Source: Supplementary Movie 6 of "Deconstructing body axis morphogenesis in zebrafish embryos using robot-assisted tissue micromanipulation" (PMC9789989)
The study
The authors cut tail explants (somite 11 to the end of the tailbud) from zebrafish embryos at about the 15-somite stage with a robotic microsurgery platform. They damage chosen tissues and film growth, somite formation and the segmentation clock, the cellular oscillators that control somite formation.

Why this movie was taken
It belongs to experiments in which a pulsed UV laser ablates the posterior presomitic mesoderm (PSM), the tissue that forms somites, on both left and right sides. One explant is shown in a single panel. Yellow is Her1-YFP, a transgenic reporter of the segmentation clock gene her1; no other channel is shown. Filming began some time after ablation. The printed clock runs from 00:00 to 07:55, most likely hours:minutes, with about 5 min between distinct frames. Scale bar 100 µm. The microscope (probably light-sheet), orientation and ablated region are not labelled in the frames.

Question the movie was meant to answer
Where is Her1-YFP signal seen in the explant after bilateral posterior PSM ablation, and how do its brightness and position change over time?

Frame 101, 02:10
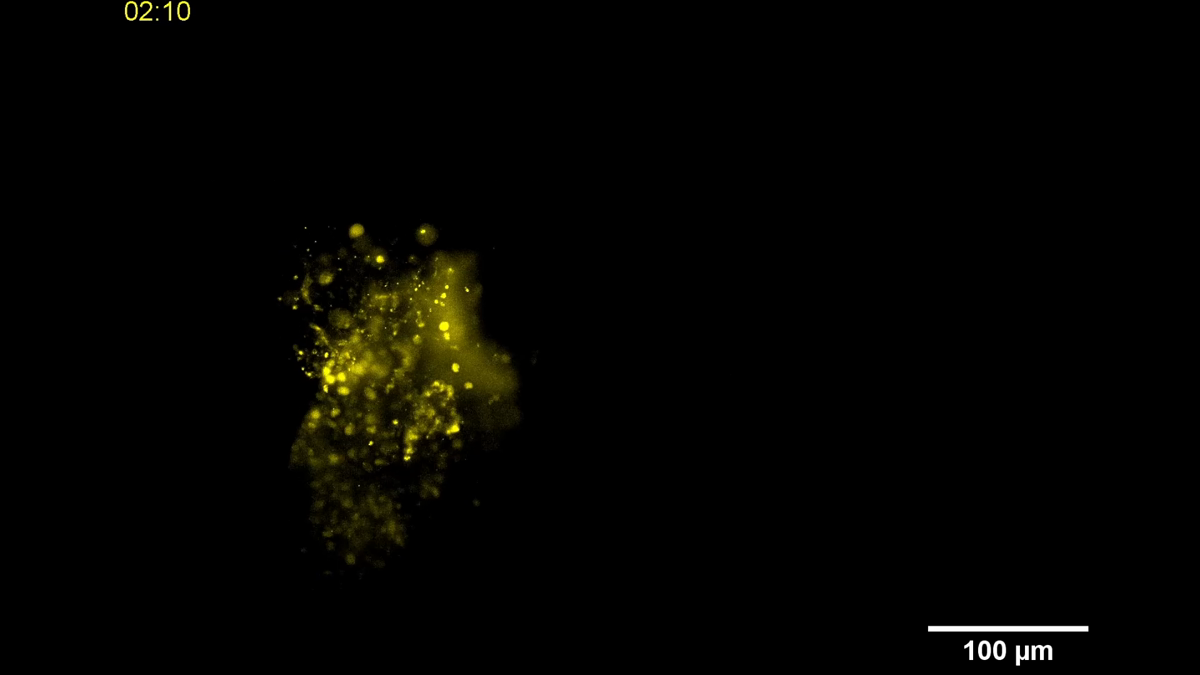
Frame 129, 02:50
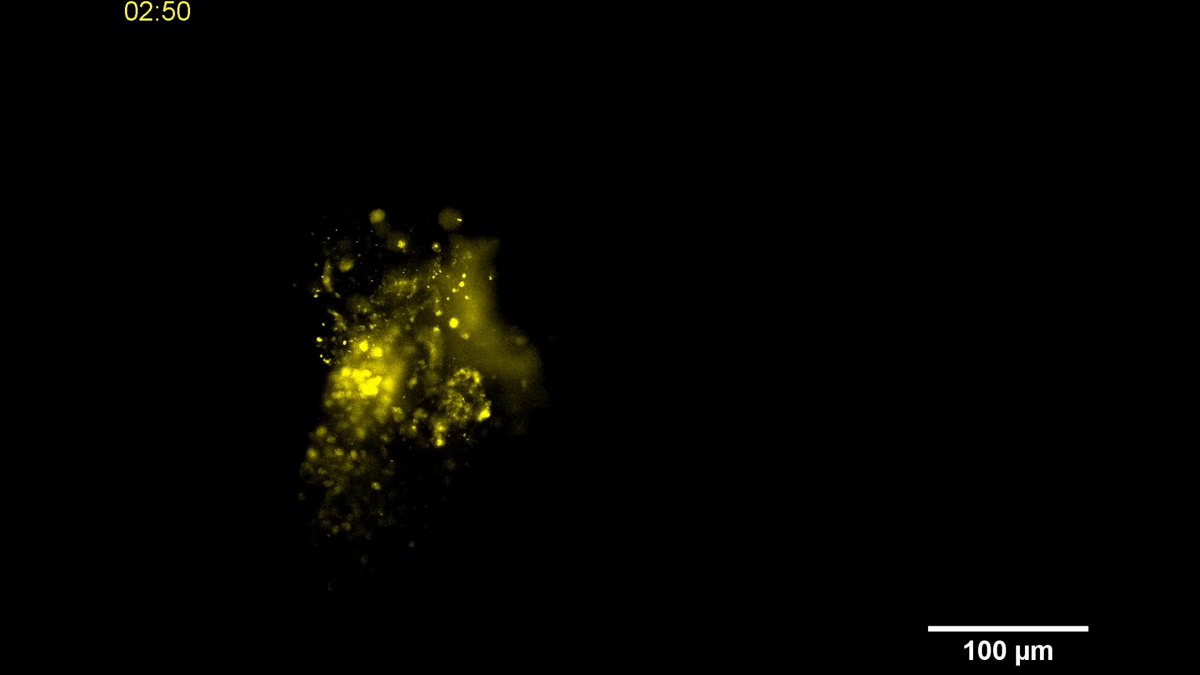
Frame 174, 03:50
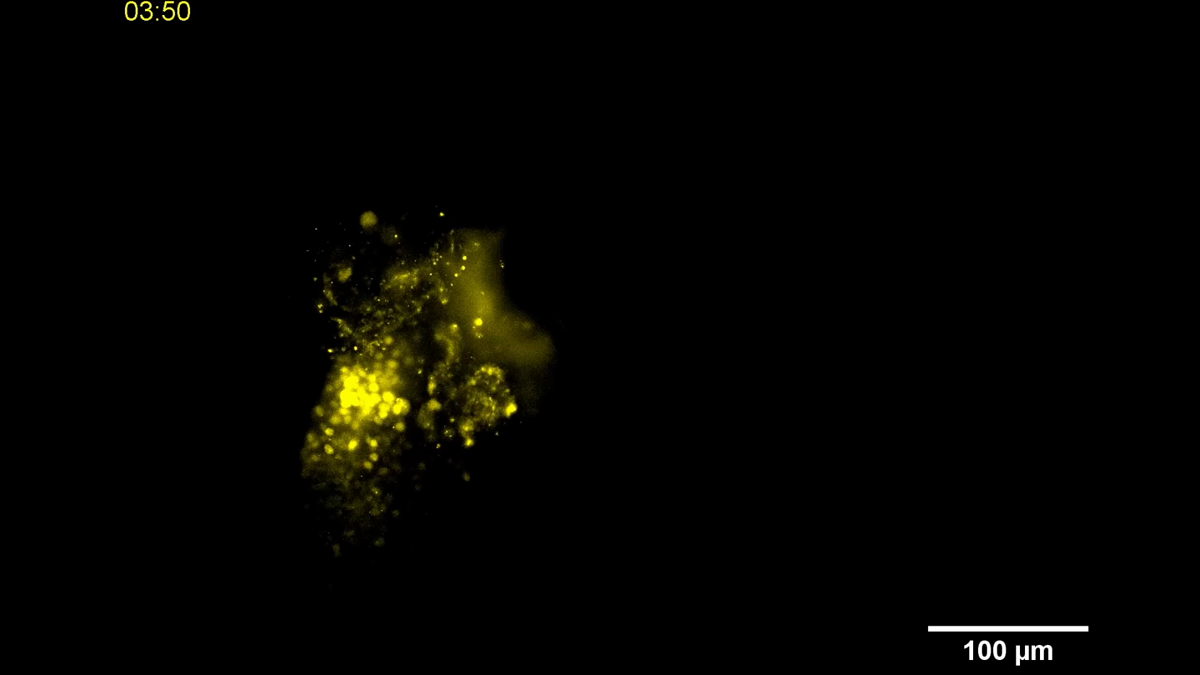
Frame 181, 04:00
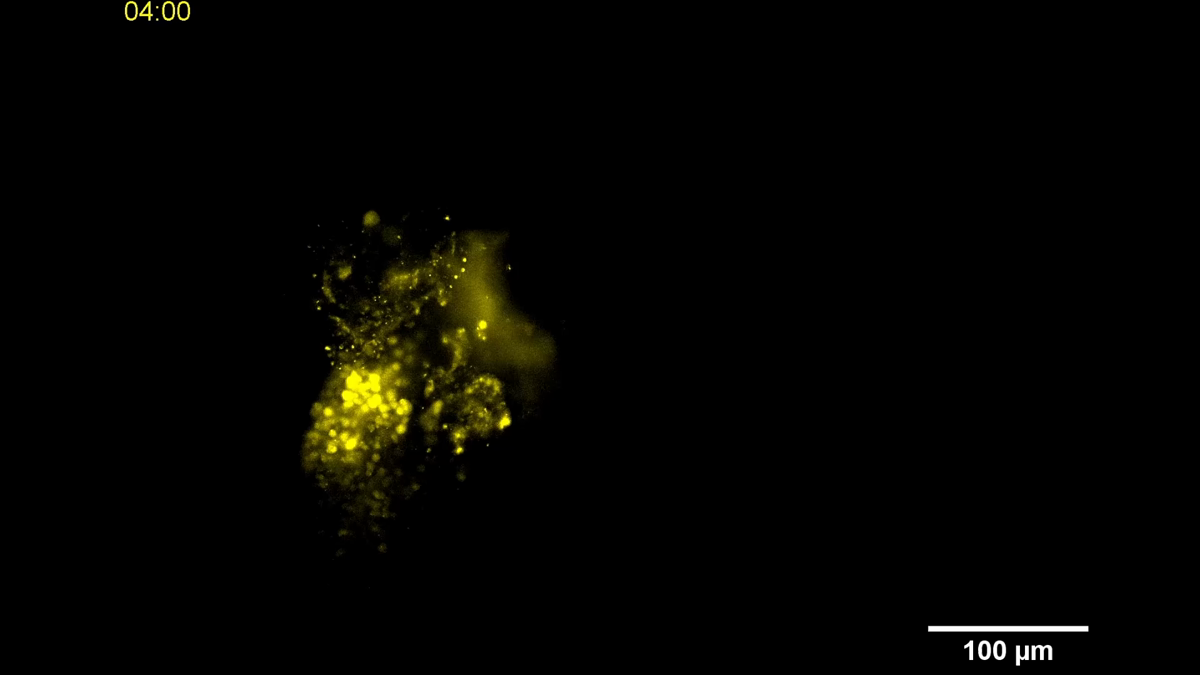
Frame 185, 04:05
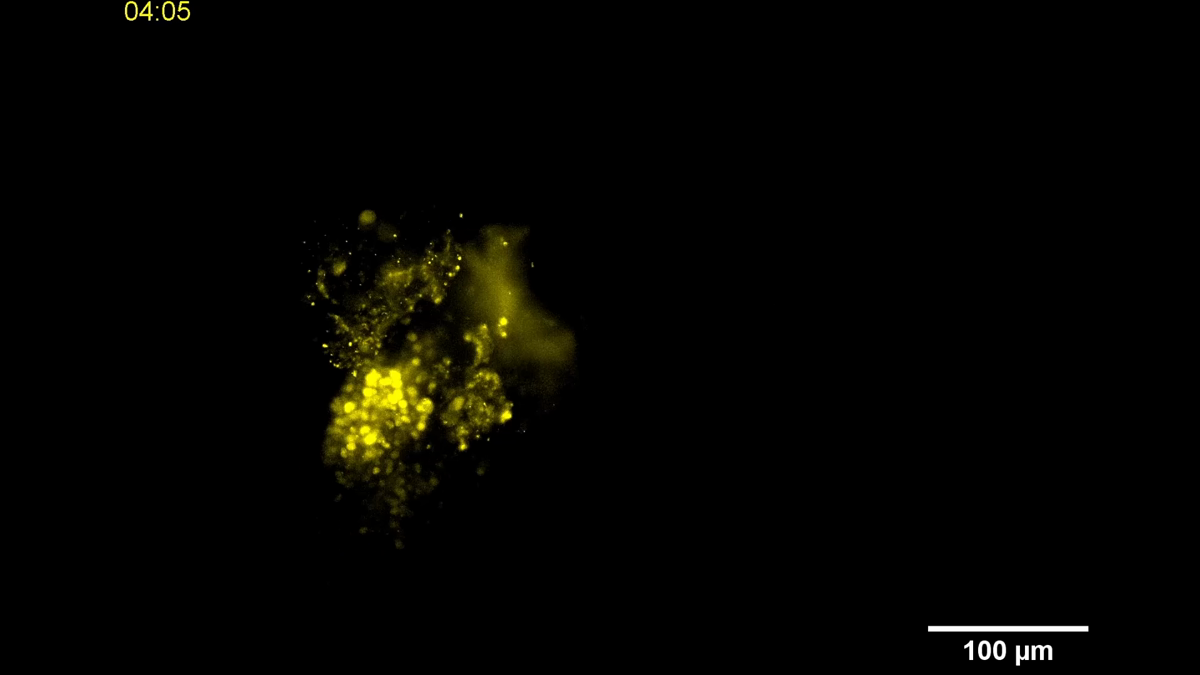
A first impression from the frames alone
High-amplitude Her1 stage is rebuilt over successive cycles after a period without it. Seen: before about 01:40 the tailbud piece makes only dim pulses. A few nuclei at its gap-facing margin then reach the display limit, and the bright inner domain is a small patch at 02:50, larger at 03:20-03:35 and larger still by 04:30. Known from the notes: in cultured PSM cells peak Her1 rises over successive cycles. Inference: ablation removed the mature, bright stage and left immature, dim oscillators, which then aged into it. The delay would measure how long PSM takes to regenerate that stage. The authors' 'loss' would then be a missing age class and not a stopped clock.

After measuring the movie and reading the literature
Tailbud cells brighten stepwise behind a laser gap
In one zebrafish tail whose segment-forming tissue was cut through by laser, the tissue behind the gap kept pulsing and brightened over two to three pulses, most likely because these cells normally brighten as they mature.

What is missing comes first. There is one explant, one clipped projection and no Her1 control, and the single-nucleus test did not confirm the claim: 2 of 6 successive peak pairs rose, in tracks crowded by debris. What follows concerns tissue, not cells.

The tailbud piece behind the gap never stops oscillating. Its far end pulses eight times, about every 50-60 minutes and later more slowly, including near 1:15 and 2:05, during or just after the captioned loss. What is lost is the bright cluster ahead of the gap, mostly gone by 1:00-1:15.

Tissue beside the gap then brightens in steps. Patches followed forward from 0:25 have median maxima of 66, 46, 130, 192 and 210 in the early inner domain, and 11, 14, 45, 60 and 115 just behind it. Between 0:55-1:40 and 3:15-4:00, 93 of 100 and 87 of 88 patches rise, against 15 of 133 and 27 of 96 debris patches. The far end has no sustained rise. A gain change could not do this. The patches overlap, so these counts are not independent cells.

Some of the observation needs correcting. The piece was not simply dim at first: a moderate inner domain existed at 0:20-0:45, and 75 of 100 of its patches dimmed before rising. Clipped spots beyond a few pixels appear by 2:00, not 1:40. Growth from 2:50 to 3:30 is clear; the claim of more by 4:30 is confounded by a view jump and merging debris.

The likeliest account is normal maturation. In embryos, tracked posterior PSM cells raise their Her1 peak in 92% of successive cycles. The source's cut posterior piece falls until about 65 minutes and peaks from about 130, and the authors describe a retained, locally autonomous schedule. They attribute the movie's loss to the wavefront reaching ablated tissue, so 'not a stopped clock' is already their view.

A missing age class is therefore a reasonable inference, but the delay has not been shown to measure regeneration, since a cut without an ablated block gives a similar one. The early dip leaves room for a damage setback, though a wave trough, rotation or overlying debris would also produce it. What is left as new is modest: a known rise in amplitude, seen at tissue level behind a laser gap in one explant. Tracked nuclei in unclipped stacks, beside an unablated control, would decide the rest.

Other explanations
1. View, depth or debris masking of the inner flank before about 1:45: about 35% as a contributor, about 10% as the main cause. For: strong rotation and drift in the first 40 min; inner back-traces run off the visible tissue. Against: the rise continues from 1:45-2:35 to 2:40-3:10 (99/100 inner, 76/88 behind) while debris falls.
2. Damage or handling setback, then recovery: about 12%. For: 75/100 inner patches dim, 66 to 46, before rising to 210. Against: a wave trough or masking gives the same dip; the far-end clock continues.
3. Regeneration of the bright zone from newly arrived progenitors: under 5%. Against: existing tissue carried forward from 0:25 itself becomes bright (93/100 and 87/88), within the limits of flow tracking.
4. Debris or dead-cell fluorescence: under 5%. The patch has round nuclei; debris dims.
5. Gain or exposure change: under 3%. Near-gap tissue rises while far-end tissue stays flat and debris and the old cluster fall in the same frames.

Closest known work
Nearest: PMC11643631 (opened, passages). Same reporter and posterior PSM cells; peaks rise in 92% of successive cycles in the embryo (n=128 tracked cells, 2 embryos) and 72% in culture. Differs: single cells, no ablation gap.
PMC9789989 (source, opened): delayed rise in a cut posterior piece. Differs: bulk intensity, cut and not ablated.
PMC10576776 (opened, passages): high amplitude precedes successful segmentation. Differs: mutants and stress, no surgery.
PMC4803185 (abstract only): isolated tailbud cells oscillate autonomously.
PMC7984840 (abstract only): pattern recovery after Notch inhibition, a different cause.
Left as new: only that the rise is also visible, at tissue level in one explant, behind a laser gap.

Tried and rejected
Single-nucleus linking: only 6 successive pairs, 2 rising; did not confirm the claim. Tracing patches back before 1:45: ran off the tissue, discarded, replaced by forward tracing. Flow round-trip error only shows self-consistency. Areas and parcels after 4:05: unreliable because of the view jump. My earlier y-band parcels include debris-contaminated bands that plateau or fall (340, 360, 380). Delay read as regeneration time: rejected.

